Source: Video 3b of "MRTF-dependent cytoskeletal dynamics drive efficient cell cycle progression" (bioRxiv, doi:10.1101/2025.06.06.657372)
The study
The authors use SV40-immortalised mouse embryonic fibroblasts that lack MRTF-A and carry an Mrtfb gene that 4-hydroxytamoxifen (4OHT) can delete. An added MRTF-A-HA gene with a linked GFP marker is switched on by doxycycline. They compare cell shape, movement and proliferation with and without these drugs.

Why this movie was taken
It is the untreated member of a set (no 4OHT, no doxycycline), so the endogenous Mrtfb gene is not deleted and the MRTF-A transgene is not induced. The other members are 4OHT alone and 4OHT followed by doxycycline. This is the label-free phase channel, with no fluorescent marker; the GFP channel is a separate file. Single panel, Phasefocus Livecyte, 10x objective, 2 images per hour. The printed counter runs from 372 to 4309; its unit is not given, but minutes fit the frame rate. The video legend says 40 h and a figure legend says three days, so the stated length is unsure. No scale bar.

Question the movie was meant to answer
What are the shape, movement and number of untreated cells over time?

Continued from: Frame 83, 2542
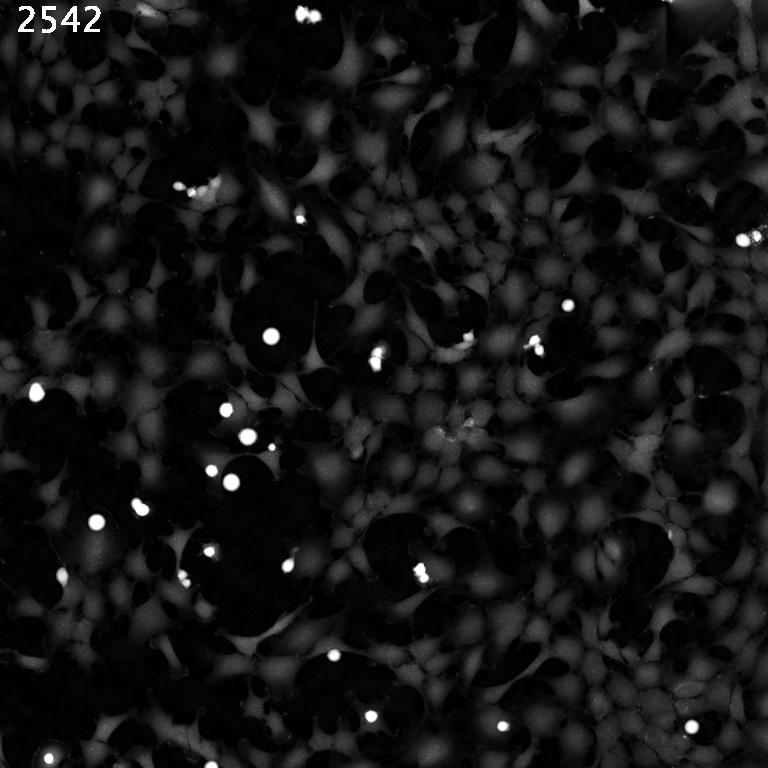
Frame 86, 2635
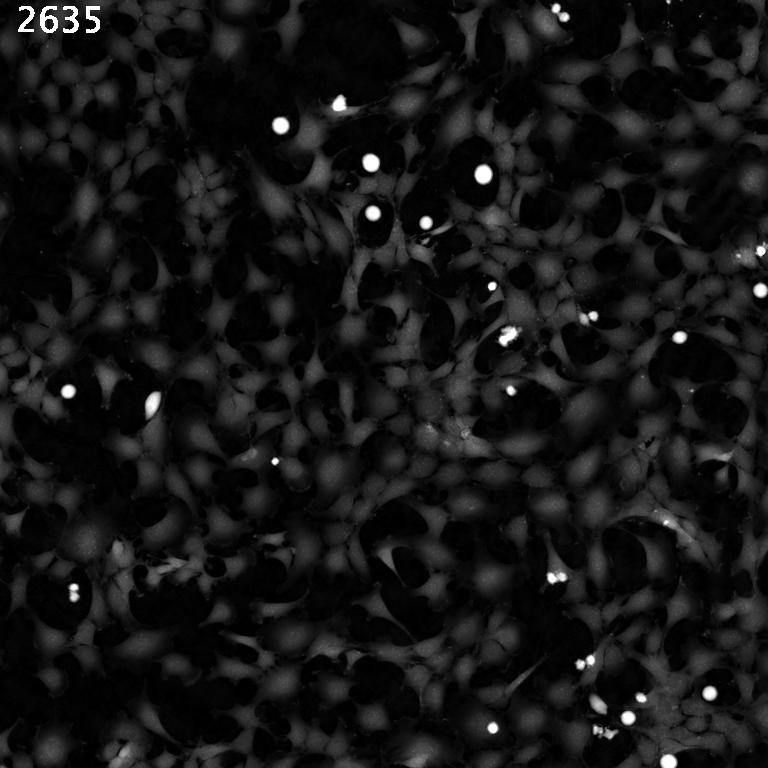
These fibroblasts have closed most of the large gap left of centre by finishing their divisions and respreading, which corrects my suggestion that some cells there were detaching. The sphere at its upper end becomes a compact sphere beside a thick, spreading body at clock 2573, and only flattened cells remain there by 2635. The cluster below breaks into lobes at 2573 and is nearly flat by 2604. Only one tiny body stays unspread, probably a dead fragment. Such gaps are therefore largely temporary.

Rounding has now shifted to the packed upper-centre patch, where one sphere at 2604 is joined by four more nearby at 2635, several ringed by bare substrate. Local synchrony among related cells is plausible; neighbours pulling back as the rounding cell releases its contacts may enlarge each ring.

A broad, domed cell at the right becomes a very large sphere at 2573, is lobed by 2604, and is respreading as thick pieces by 2635. Daughter number is unclear, but large size alone does not impose mitotic delay.

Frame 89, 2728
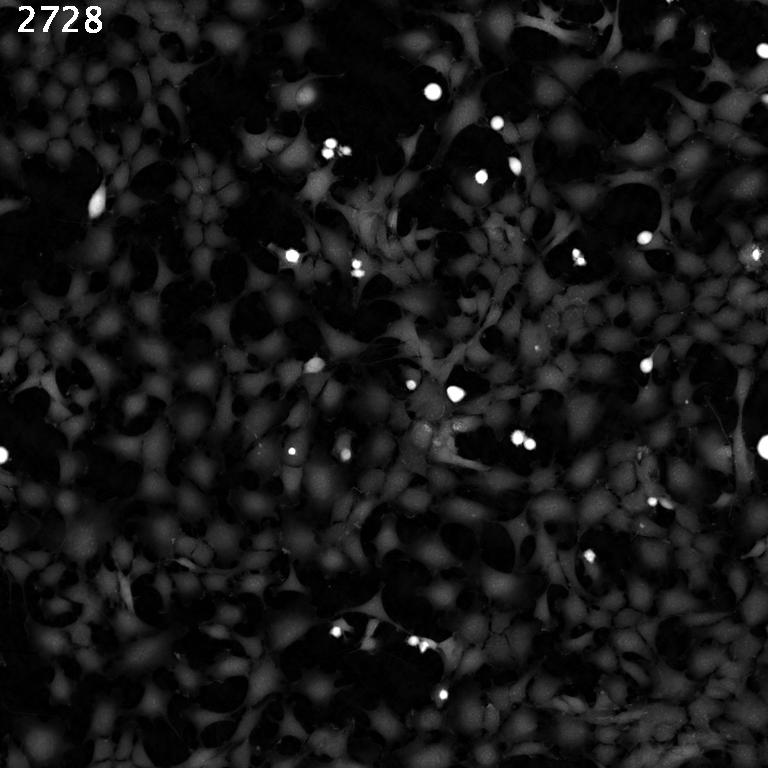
These fibroblasts turn the upper-centre burst of rounding into divisions, strengthening the case for local synchrony. Of the five spheres there, four are doublets or lobed by clock 2666. The two lower ones are largely flat by 2728, and a patch of small spread cells has refilled their bare rings. The fifth stays round through 2666, becomes irregular at 2697, and at 2728 shows three compact lobes plus small pieces. Delayed, multipolar division could explain this, but blebbing or death could too.

Further down, one cell near the centre is round at 2666, a doublet at 2697 and mostly spread by 2728. A larger one nearby cleaves just as promptly, but its daughters remain compact, so respreading is the more variable step here.

The lower-right spheres and doublets have given way to a dense patch of spread cells, partly aligned. The tiny unspread body left of centre persists, still fitting a dead fragment.

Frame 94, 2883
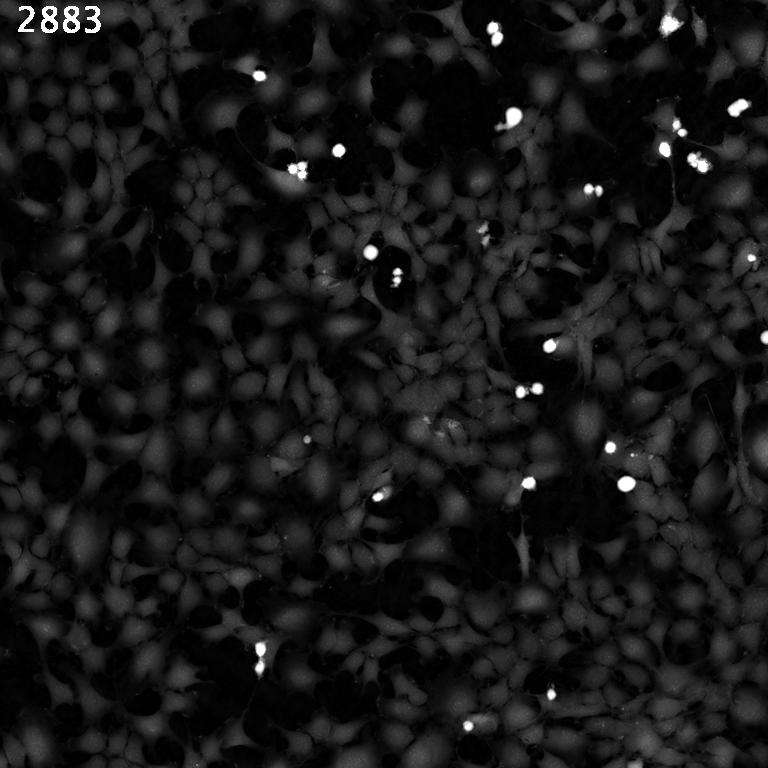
These fibroblasts are still dividing faster than they visibly die, and their daughters refill bare substrate: spread neighbours now occupy much of the gap below the centre. Rounding is again patchy. Two upper-right spheres at clock 2852 are a doublet and a lobed body by 2883.

Cleavage remains quick, but respreading can differ between sisters. The upper-centre sphere is a doublet at 2759, yet one daughter apparently stays compact through 2821 while its partner is no longer evident, probably already flat. Adhesions and protrusions may thus be rebuilt at different rates.

A sphere in the central patch turns ragged by 2821, then becomes small, flattening lobes, consistent with blebbing during mitotic exit. Left of it, a compact body sheds specks at 2852 and leaves only faint granular material at 2883, more like death with loss of dry mass. The earlier three-lobed cell can no longer be traced among new round bodies, so multipolar division stays unproven.

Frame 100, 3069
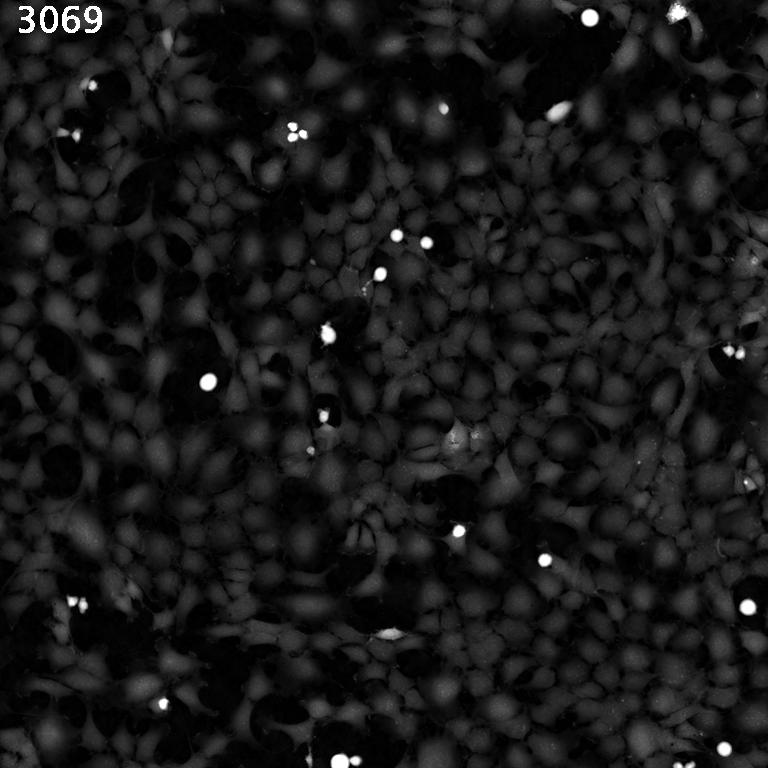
These fibroblasts are turning a patchy culture into a nearly continuous layer of polygonal cells, as division and respreading fill the bare areas below and right of centre. The layer is still dynamic: rounding reopens a gap near the centre by clock 2945, and spread cells have closed it by 3069.

A few cells fail to rejoin it. In the upper centre, one sphere stretches at 2914, becomes a bent rod joined to a compact body by 2945, and is still a compact body trailing a beaded thread at 3069. Dying monocytes extend beaded membrane strands (PMC4490561), so early apoptosis is possible, but the body stays smooth and intact for over three hours, so a prolonged mitotic delay or a stuck bridge after abnormal cleavage fits equally well.

A lobed cluster to its upper left likewise stays compact, as three or four bodies that never flatten, which fits fragmentation of a dying cell. A sphere beside it at 2914 is lobed at 2945 and spreading by 2976. Neighbours on the same substrate therefore differ in outcome, which suggests cell-intrinsic failure rather than poor local adhesion.

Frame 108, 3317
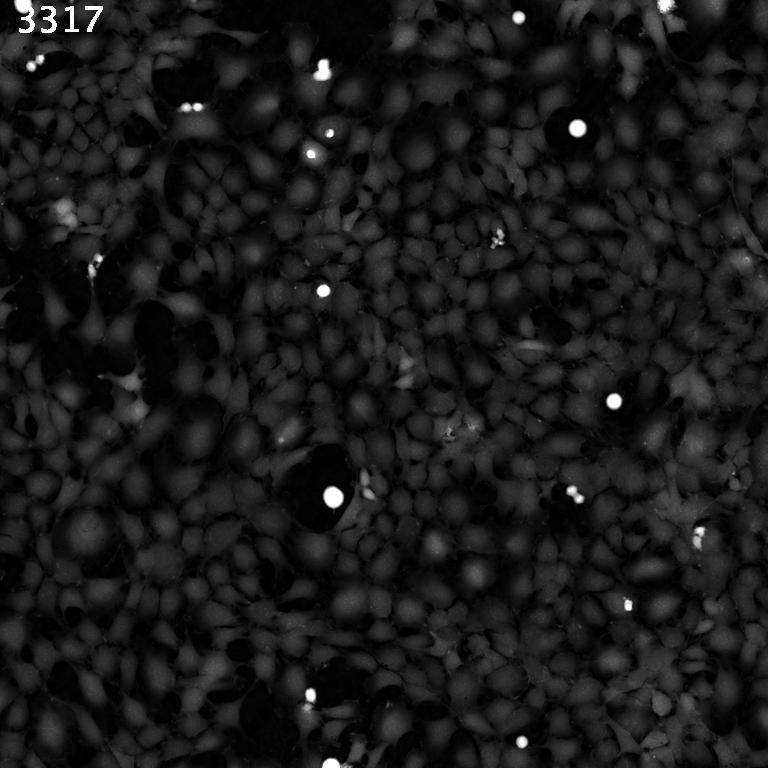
These fibroblasts still divide in a nearly continuous layer, so crowding has imposed no complete arrest, although net growth is slowing; weakened Rb control may contribute. Just below centre, a small sphere at clock 3286 becomes two thick, spreading bodies by 3317, and a neighbouring large cell rounds in that interval inside a broad bare ring. Near the left edge a gap several cells wide opens by 3224 and is being bridged by 3317.

At lower left, the giant flat cell that left mitosis undivided by 1922 tries again, about 20 h later. It is a very large sphere at 3162 and 3193, lobed at 3224, and by 3255 a dome carrying a compact body; by 3317 one large flat cell lies there. Repeated failed division would raise its ploidy further, though DNA is not labelled.

Death is clearer too. Right of centre, a small sphere at 3193 is a cluster of fragments by 3224 and remains one at 3317, as expected of apoptosis. The upper-centre cluster disperses into compact bodies on spread cells, probably being engulfed, which favours death. The formerly beaded cell apparently remains round and unspread, arrested or dead.

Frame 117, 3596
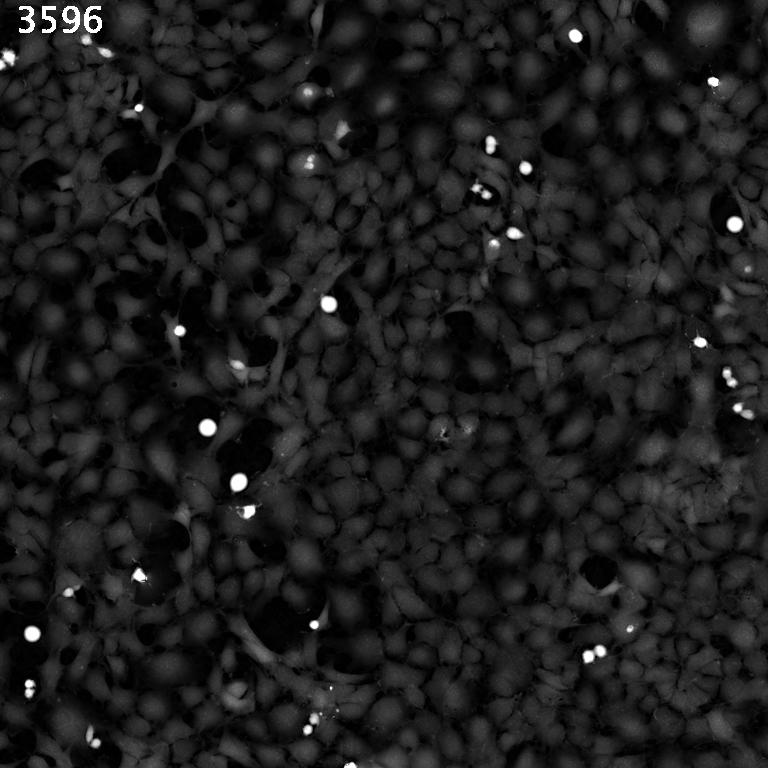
These fibroblasts keep dividing in their crowded layer, while a few now visibly collapse. The large cell in the broad bare ring below centre elongates by clock 3348, is thick lobes and spreading bodies at 3410, and its ring is largely refilled by 3472. Its size again did not delay it. Right of it, two neighbouring spheres at 3379 give four compact bodies in a row at 3410; most are flat by 3472, but one stays compact to 3503. Another local burst produces several doublets at upper left of centre by 3534, mostly flattened by 3596.

The once-beaded round cell in the upper centre apparently recovers. It is still a smooth sphere at 3410, but at 3441 a thick, flattening cell lies in its place. If it is the same cell, it stayed round for almost nine hours, so long rounding need not mean death.

To the left, a spread cell turns granular at 3410 to 3441, then by 3472 is a compact body with branching threads, unspread through 3596. Surface blebbing followed by contraction fits apoptosis better than mitosis. A second spiky, compact body appears nearby at 3534. Scattered deaths beside healthy divisions suggest damage to individual cells rather than general starvation.

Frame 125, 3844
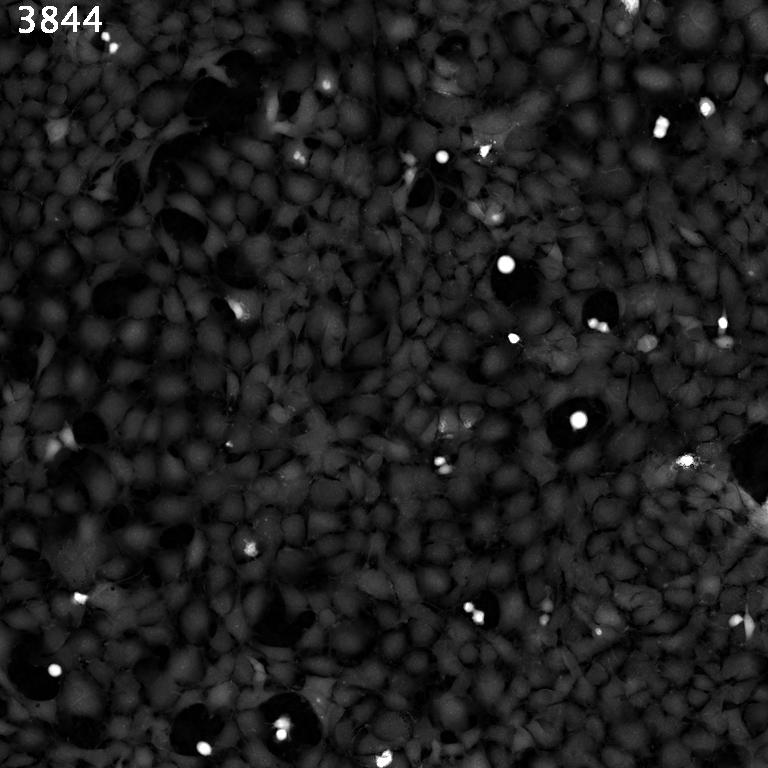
These fibroblasts keep dividing in their near-confluent layer, so crowding still imposes no complete arrest. On the left, a sphere at clock 3813 is already two thick, spreading cells beside a bare patch at 3844. Two large cells right of centre round within that same interval, retracting into spheres inside wide bare rings.

Mitotic exit is less uniform. Of two neighbouring spheres below left of centre, the upper cleaves by 3627 and only flat cells remain there by 3658. A third cell just below left of it rounds at 3658, stays lumpy at 3689 and 3720 and is flattening at 3751. The lower sphere becomes a spread dome topped by a compact body at 3658, and by 3751 spread cells and a small speck remain; it respread, with unequal cleavage or a shed fragment possible.

Toward the right edge, two neighbours diverge: both are spheres at 3658, but one divides by 3720 while the other is ringed by granules at 3689 and shrinks to a granular body by 3844, fitting death. The two spiky bodies on the left remain unspread.

At the right edge, a large gap opens between 3813 and 3844 with a thick cell margin below it. Contractile recoil of the layer is likely, but its cause is not visible.

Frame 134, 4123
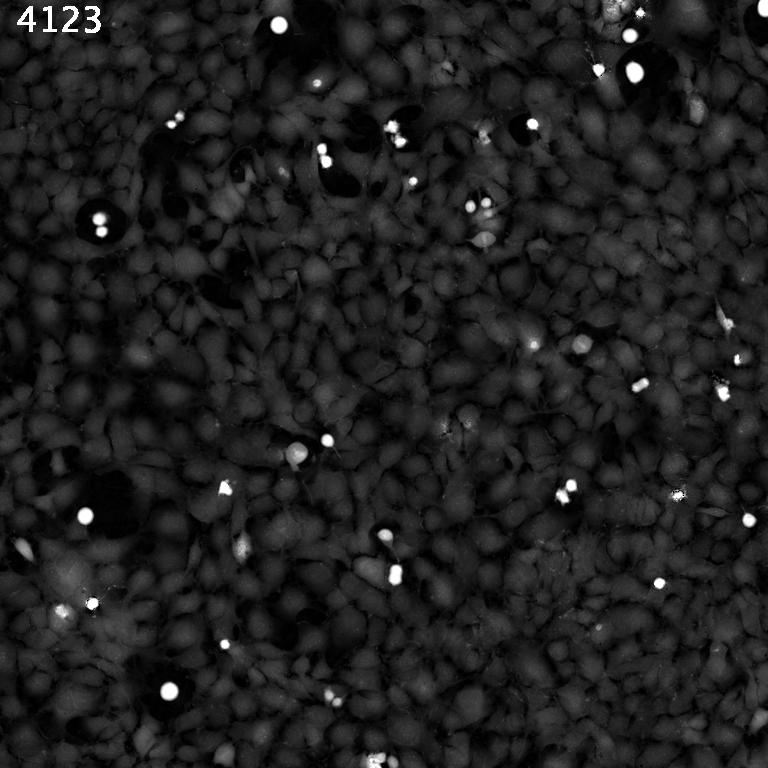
The large cells' wide bare rings are temporary again, and at least one of these cells divides: the upper of the two spheres right of centre is a doublet by clock 3875, thick spreading cells by 3906, and its ring is refilled by 3937. The lower is a compact body beside a thick, spreading one at 3875, and flat cells cover its site by 3906. The right-edge gap also closes by 3906 as a thick cell spreads across it, flattening further by 3968. The layer therefore reseals within about one to two hours if the counter is in minutes, probably through release of contact inhibition at the free edges.

Proliferation continues despite near-confluence. Several upper-centre cells are round at 4092, and by 4123 one is a clean doublet and another lobed, while an isolated left-hand sphere has cleaved inside its ring. Other large cells have newly rounded, including ones at upper right and lower left. Neither crowding nor large size prevents mitotic entry with MRTF-B alone, though net growth is now slow.

The granular body toward the right edge stays unspread throughout, which fits death, with its remnants stuck to neighbours.

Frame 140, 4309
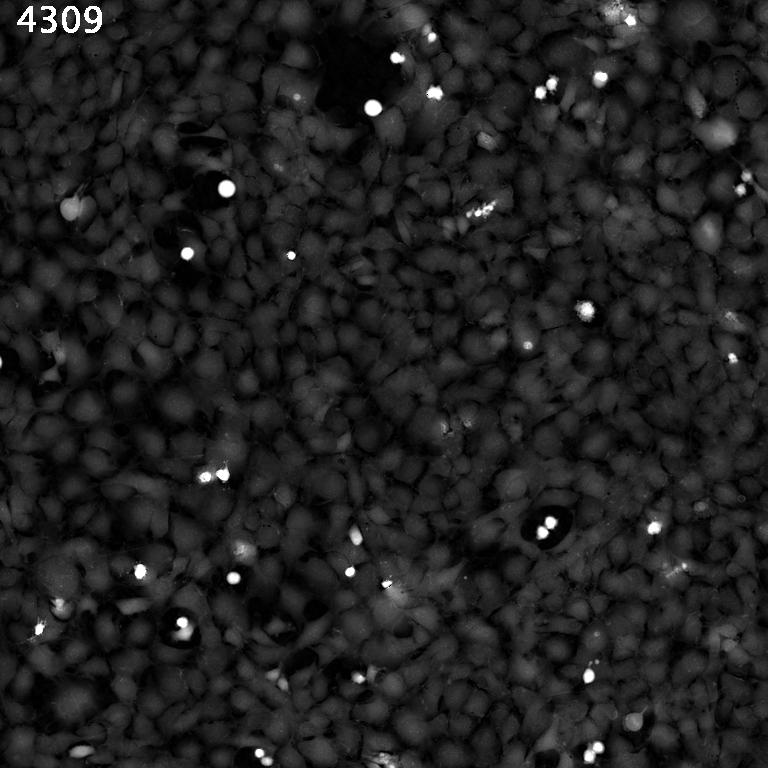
These fibroblasts end the movie still dividing within a near-confluent layer. Right of the upper centre, one cell thickens by clock 4185, is a sphere at 4216 and two thick, spreading bodies at 4247. Right of centre below, another rounds inside a bare ring by 4278 and is a doublet by 4309. The large lower-left sphere becomes lobed and its site is respread by 4247, while a new bare gap at upper centre remains open beside a rounded cell.

Death proceeds alongside. Two compact bodies in the upper centre break into beads between 4154 and 4185 and never respread, fitting apoptosis, possibly of newly divided sisters.

Across the movie, crescent and tailed migrants became crowded polygons that slowed without stopping: typical displacement per half hour fell about threefold, and the doubling time of total cell material lengthened from roughly 13 h to over 50 h. Round cells became only about half as frequent per cell as at their peak, so fewer divisions probably combine with continuing losses and, perhaps, smaller net gain per division. If the counter is minutes, it runs from 0 to about 72 h, closer to three days than 40 h. This baseline shows only that these behaviours are compatible with MRTF-B as the sole MRTF.

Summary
These fibroblasts have MRTF-B as their only MRTF. In other work, MRTFs bind monomeric actin and work through SRF on cytoskeletal genes (PMC4963197), but no MRTF activity is visible here. Taking the counter as minutes, the movie runs from 0 to about 72 h. At clock 372, several dozen separated crescent-shaped and tailed cells crawl over open substrate. By 1736 they have multiplied and many are spindles or stars; by 3069 division and respreading have made a nearly continuous layer of polygonal cells, and by 4309 it is near-confluent. Mitosis recurs throughout: cells round, cleave, often within one or two frames (about half an hour to an hour), then usually respread over one to two hours. Daughters crawl apart while space remains and later refill gaps. As the layer closes, cells move less and net growth slows, yet mitoses continue, perhaps because SV40 T antigen weakens Rb and p53 control. Scattered deaths become clearer after about 3200; the population never shrinks.

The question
Shape is clear: crescents and tailed cells (372), spindles and stars (1736), then crowded polygons (3069, 4309). Number rises roughly tenfold, from about 70 cells at 372 to about 700 at 4309 (approximate automated counts), mainly through division, although migration into the field may contribute. Growth is not steady: total phase signal, which follows dry mass, doubles in roughly 13 h at first, 31 h around 2604–3472 and over 50 h at the end. Movement falls about threefold: a typical cell shifts about a quarter of its width per half hour before 1300 and about a tenth after 3500. Long tracks, persistence and absolute speeds were not obtained, and no scale bar is given. The 4OHT companion starts at a similar density, about 50 cells, but reaches only about 200; its cells stay compact, clump and already take smaller steps while sparse. This agrees with a role for MRTF-B in spreading, movement and growth, but it is one field each. The absolute time scale remains inferred.

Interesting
1. Some mitoses apparently fail, and failure can repeat. A cell near the left edge stayed round for about five hours (1550–1829) and became one large flat cell by 1922. It stayed single, rounded again at 3162, and by 3317 was one flat cell again. Other large cells divided promptly. In other work, mitotic slippage and failed cytokinesis are routes to whole-genome doubling (PMC13672370). Moderate confidence, since a sister could be hidden. Test with H2B and membrane reporters, tracking ploidy.

2. Mitoses cluster locally for part of the movie. Between about 2480 and 3380, close pairs of round cells are about 1.6 times as common as expected from randomly chosen cells; before and after, they are not more common than chance. Related cells may stay in step, or neighbours may influence entry into division. Low to moderate confidence, since unspread dead bodies could contribute. Test with lineage tracking and FUCCI, comparing sister timing with randomised positions.

3. Rounding cells open bare rings in the crowded layer (3286–3317, 3844, 4309), which usually refill within hours. The rings are clear; their cause is not. Weak cell–cell adhesion, neighbour recoil or simple withdrawal of a spread cell could explain them. Test by imaging cadherin, focal adhesions and myosin, with traction microscopy and mild ROCK inhibition, and compare ring size after Mrtfb deletion.

